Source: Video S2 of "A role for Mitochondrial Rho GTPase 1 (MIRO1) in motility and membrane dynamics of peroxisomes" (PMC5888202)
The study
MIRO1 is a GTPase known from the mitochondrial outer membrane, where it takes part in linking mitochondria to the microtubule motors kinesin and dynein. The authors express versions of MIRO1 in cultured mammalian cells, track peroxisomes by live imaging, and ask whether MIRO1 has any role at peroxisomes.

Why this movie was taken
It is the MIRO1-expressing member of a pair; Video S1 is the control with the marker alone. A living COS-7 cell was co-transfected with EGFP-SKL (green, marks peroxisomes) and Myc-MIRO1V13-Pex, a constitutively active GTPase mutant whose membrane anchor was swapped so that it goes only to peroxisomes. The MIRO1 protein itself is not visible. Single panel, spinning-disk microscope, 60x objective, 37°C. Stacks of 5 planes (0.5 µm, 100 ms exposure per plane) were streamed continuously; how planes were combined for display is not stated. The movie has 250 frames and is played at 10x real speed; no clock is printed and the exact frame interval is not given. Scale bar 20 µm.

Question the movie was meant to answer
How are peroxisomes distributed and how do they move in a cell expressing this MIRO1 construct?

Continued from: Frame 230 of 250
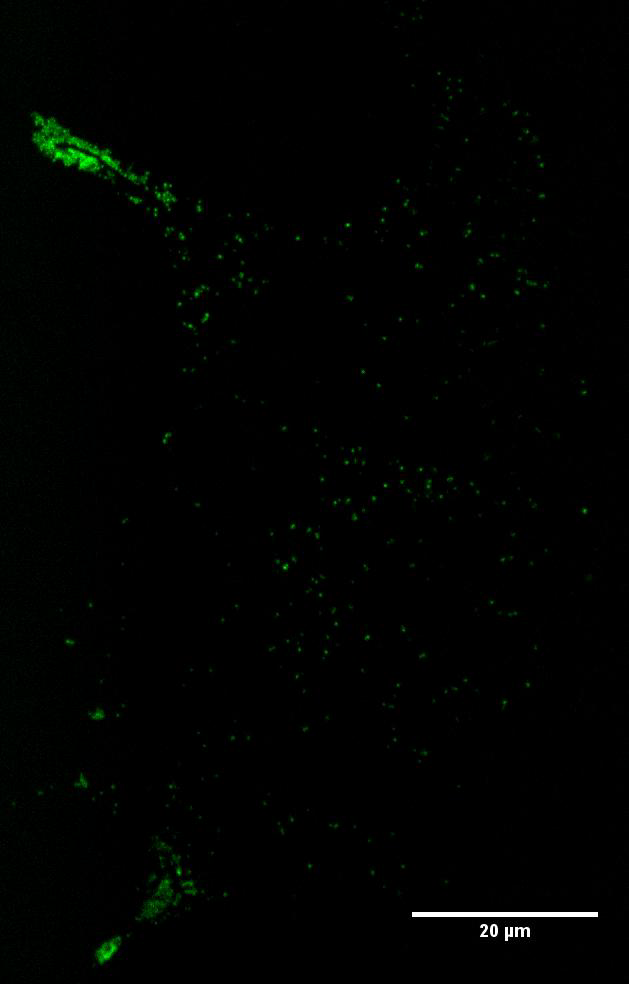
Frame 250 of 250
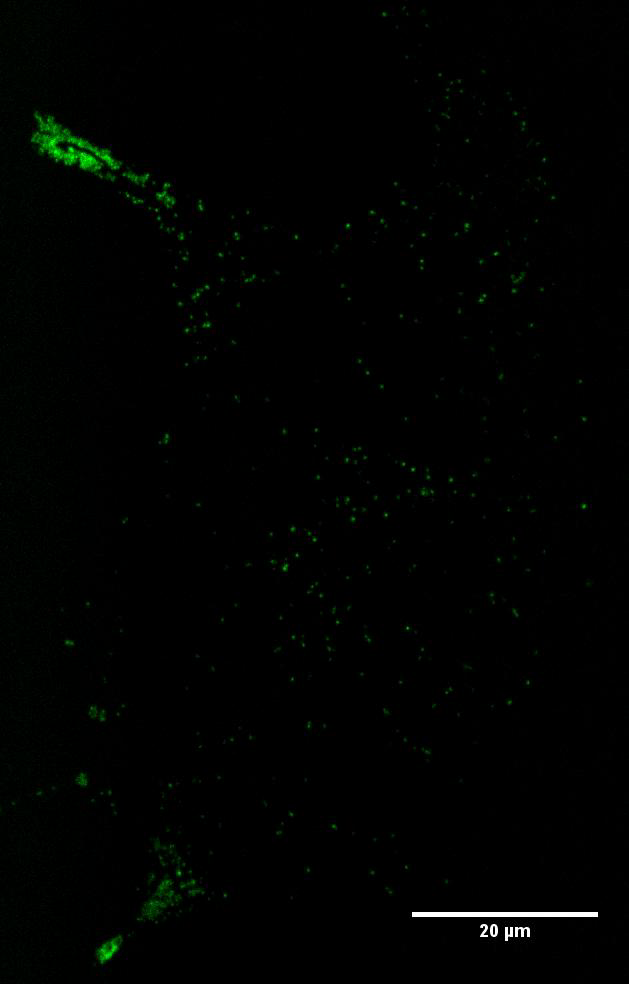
Three peroxisomes make clear directed moves in these last 10 s on the assumed timing. In the sparse interior, the one that had run inward barely shifts for about 4 s, then travels about 4 µm in 4 to 5 s to two nearly stationary peroxisomes and lines up with them; most of the distance takes 2.5 s, near 1.5 µm/s, and a slight backstep follows. Deeper in the cell a bright one moves about 3.6 µm inward. Farther away, a faint one goes about 4.6 µm one way at 0.8 µm/s and then returns almost 3 µm roughly along its path. A reversal at similar speed suggests opposing motors taking turns on one organelle, or a switch of track, rather than drag.

The packed tip remains a retained store, though the outer end of its central gap widens and its stalk row breaks. Accumulation therefore probably preceded filming, with tip retention and bidirectional traffic outside it now. Other work found that MIRO1 overexpression sends peroxisomes to the periphery unless microtubules are removed [PMC6284566], which fits this picture; one cell cannot prove it.

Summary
MIRO1 on mitochondria helps link the organelle to kinesin and dynein. Here an active form sits on peroxisomes, where more outward motor pulling would be expected to push them toward microtubule plus ends at the cell edge. Peroxisomes were already packed into one extension's tip at frame 1, with a smaller crowd in the opposite extension. The pack persisted for 250 frames, about 125 s if each stack takes roughly 0.5 s. It reshaped throughout, its central gap narrowing and reopening, but showed no clear net import or export. Signal in the pack and in the rest of the cell both fell to about half, and the control movie dims similarly, so the loss is bleaching rather than peroxisome export.

In the cell body, most peroxisomes jiggled, formed temporary files and touched reversibly, but directed runs recurred in nearly every interval. Clear cases covered about 5 µm toward the margin (frames 36–44), 4.7 µm toward the margin in 1.5 s (63–66), 7.5 µm inward (140–153), and 4.6 µm out followed by a return (232–250). Typical speeds were 0.8 to 1.2 µm/s. The movie therefore shows an accumulation being maintained, not built, beside lively two-way traffic.

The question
The movie answers the distribution part clearly: peroxisomes concentrate at the ends of two extensions and stay sparse inside, in every frame. In the control (Video S1) they cluster in the cell's central region, with no packed tip. On movement, most peroxisomes travel little at any moment, while a minority run several micrometres. Automatic tracking outside the packed regions found 56 candidate runs of at least 2 µm, against 17 in the control for a similar amount of tracked time, a roughly threefold excess. That is one cell each, and the dimmer MIRO1 cell is harder to track. Of the 56, 25 went toward the nearest edge, 15 inward and 16 neither, so no strong outward bias shows during filming. The pack's origin is not seen. Other work fits the MIRO1 reading: overexpressed MIRO1 moved peroxisomes outward unless microtubules were removed, and an active mutant raised fast directed movement [PMC6284566]. Knockouts, however, left distribution and fast movement unchanged [PMC6284566], and in another COS-7 study the outward shift needed added TRAK1 and kinesin [PMC9615026]. Microtubules and motors are unseen here.

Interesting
1. A curved channel without peroxisomes runs along the packed tip in all frames, although its ends fill and reopen. A cytoskeletal bundle, another organelle or a membrane gap could exclude them. I am confident that it persists but not of its cause. Labelling microtubules, actin, mitochondria and plasma membrane would distinguish these.

2. Peroxisomes in the far tip of the opposite extension, a dense patch that resolves into a small ring as it dims, shift steadily about 1 µm toward the cell body between frames 28 and 250. The large pack drifts only about 0.2 µm, so stage drift explains little of it. Tip retraction or slow inward pulling could; I am fairly sure of the shift. A membrane marker and dynein inhibition would test this.

3. Peroxisomes in the pack change places locally yet stay there, while those outside run both ways, sometimes with recoil or full reversal. Constant plus-end pulling, tethering or simple crowding could hold the pack; I am fairly sure of retention, unsure of mechanism. Photoactivating a patch would measure exchange, and acute kinesin inhibition or microtubule depolymerisation would show whether retention needs motors or tracks.

